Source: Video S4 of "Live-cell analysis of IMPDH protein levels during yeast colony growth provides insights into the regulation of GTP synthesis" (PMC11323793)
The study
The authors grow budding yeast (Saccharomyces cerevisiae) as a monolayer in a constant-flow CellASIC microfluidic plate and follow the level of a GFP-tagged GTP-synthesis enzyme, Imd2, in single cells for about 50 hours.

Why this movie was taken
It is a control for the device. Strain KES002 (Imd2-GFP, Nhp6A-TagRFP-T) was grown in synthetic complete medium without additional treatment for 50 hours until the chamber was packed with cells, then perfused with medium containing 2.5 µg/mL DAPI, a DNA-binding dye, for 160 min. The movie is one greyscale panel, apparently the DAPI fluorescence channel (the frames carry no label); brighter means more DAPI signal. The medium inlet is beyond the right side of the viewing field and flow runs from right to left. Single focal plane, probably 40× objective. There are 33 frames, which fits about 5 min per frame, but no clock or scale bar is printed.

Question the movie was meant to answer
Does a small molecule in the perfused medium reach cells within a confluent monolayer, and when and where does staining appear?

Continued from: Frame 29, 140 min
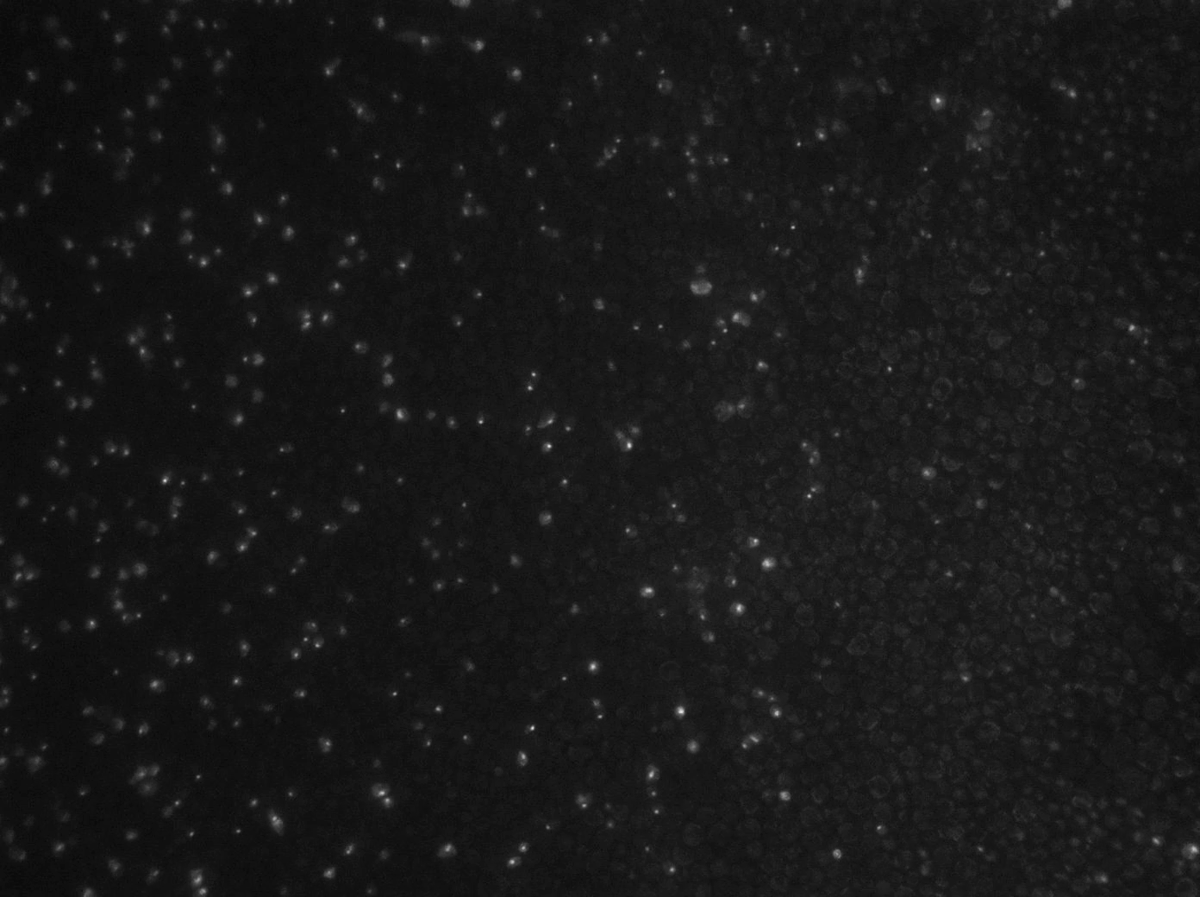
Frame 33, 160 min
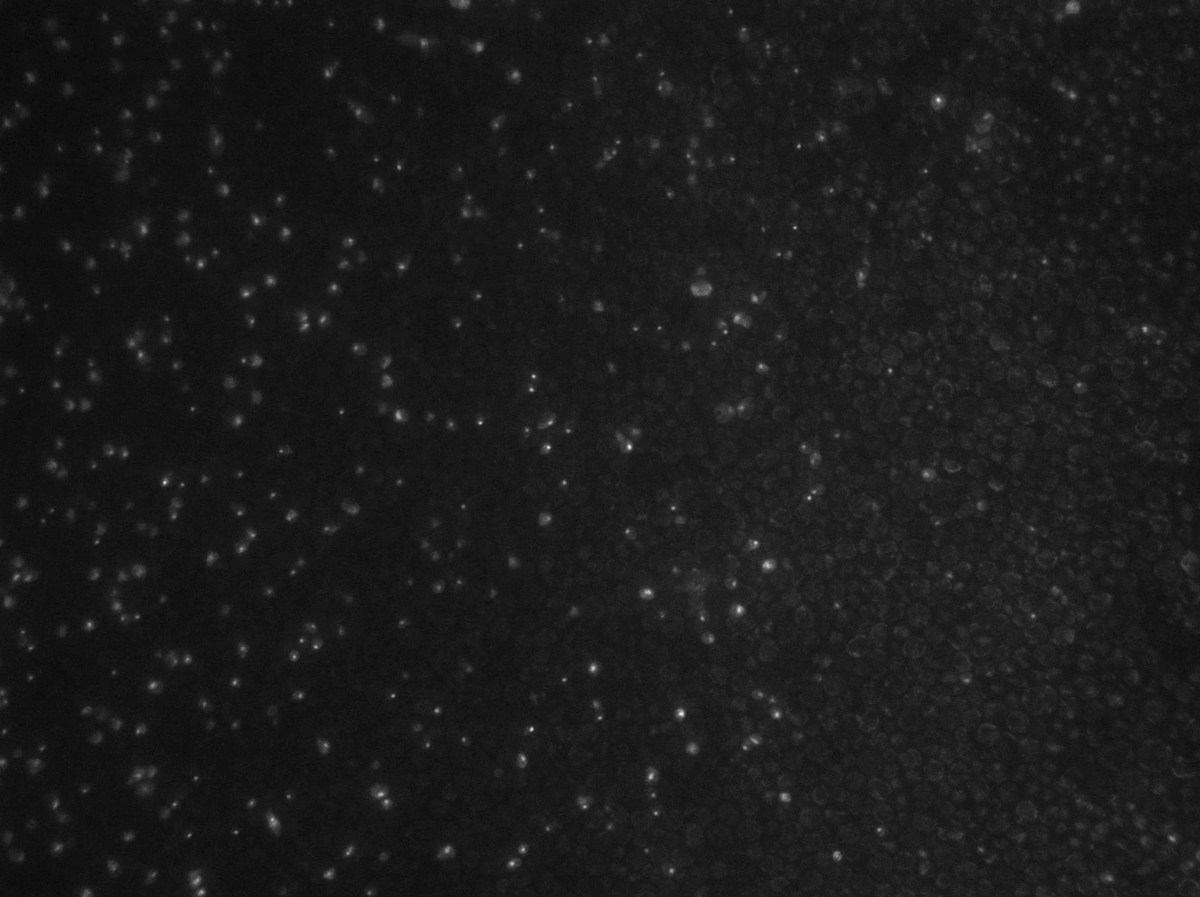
Slow DAPI uptake by intact cells continues to the end without levelling off: near the inlet, bodies and rims around dark centres are brighter than at 140 min, and faint outlines can now be followed past mid-field into its downstream side. Most still lack a distinct nuclear spot, so after 160 min their outer barriers probably still limit entry. Part of the gain is a small step across the whole field by 150 min, which is probably optical.

Two more cells in the downstream half stain abruptly, one between 140 and 150 min and one between 150 and 155 min, each with a compact spot, probably as their membranes fail.

Growth pressure still seems to push the inlet-side layer upstream. Cells in one inlet-side corner move outward, and a bright one begins to leave the field. Farthest downstream, stained cells edge a small fraction of a cell width the other way, as they have done throughout, so the layer spreads from mid-field in both directions.

Permeable cells elsewhere stay nearly constant. Together, the movie supports small-molecule delivery across the visible monolayer within about 40 min, but not equal concentrations everywhere.

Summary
A packed yeast monolayer receives medium through gaps between its cells, but each cell's wall and plasma membrane control what enters. DAPI signals both steps, because it brightens strongly on binding DNA. At 0 min only faint glow, probably autofluorescence, was visible, mostly downstream. Within 5-10 min, scattered permeable cells stained in the inlet-side half and mid-field, and those farthest downstream followed between 20 and 40 min. Many gained compact spots, probably nuclei. Those near the inlet and at mid-field then approached a plateau, while those farthest downstream kept brightening, by about half again between 60 and 160 min. From 15-20 min, the intact majority nearest the inlet took up DAPI slowly. Faint bodies and rims brightened steadily and spread past mid-field by 160 min, mostly without nuclear spots and without levelling off, whereas intact cells far downstream stayed almost invisible. Isolated cells stained late and abruptly from about 25 min to the end, in both halves of the field, perhaps as their membranes failed. The layer spread from mid-field, with inlet-side cells moving upstream, including a slide between 90 and 100 min, and downstream cells drifting slightly the other way, probably driven by growth pressure.

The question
Partly. DAPI reaches cells throughout the visible monolayer: permeable cells stain near the inlet and at mid-field within 5-10 min, and farthest downstream between 20 and 40 min. Half of the early rise comes at about 10 min in the inlet-side half, 15-20 min at mid-field and 35 min farthest downstream. The 0, 20 and 40 min frames show this most clearly, and it supports delivery of small molecules along the flow. The movie does not show that every cell receives the same concentration. Intact cells become traceable first near the inlet and later past mid-field (80, 120 and 160 min), but dye binding upstream, lower uptake downstream or uneven illumination could explain that. Dark cells cannot be scored as unreached. Nutrients that cells consume could also be depleted downstream even though DAPI arrives.

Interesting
1. Rapidly stained cells are more numerous downstream, and most match cells already bright in both the GFP and RFP signals at the end of Video S5, which appears to show the same field before DAPI. There, such cells accumulated downstream first. Nutrient depletion may favour death or leakiness, with autofluorescence marking failing cells. The pattern is clear, its cause uncertain. Propidium iodide, regrowth assays and reversed flow would test this.

2. Inlet-side cells move against the flow in stops and starts, while downstream cells drift with it. Video S5 shows the same spreading before DAPI, so the dye did not start it. Cells probably build pressure that releases intermittently. I am confident of the motion, moderately so of growth as its cause. Tracking divisions with brightfield and Nhp6A-TagRFP-T, then arresting growth with cycloheximide or stopping flow, would separate growth from flow effects.

3. Some intact inlet-side cells show rims around dark centres without nuclear spots. DAPI may lie in cytoplasm around a large vacuole, or at the wall. I am unsure which, as focus also matters. A vacuole membrane dye, a wall stain and z-stacks would distinguish them; an uncoupler would test whether membrane potential drives uptake.

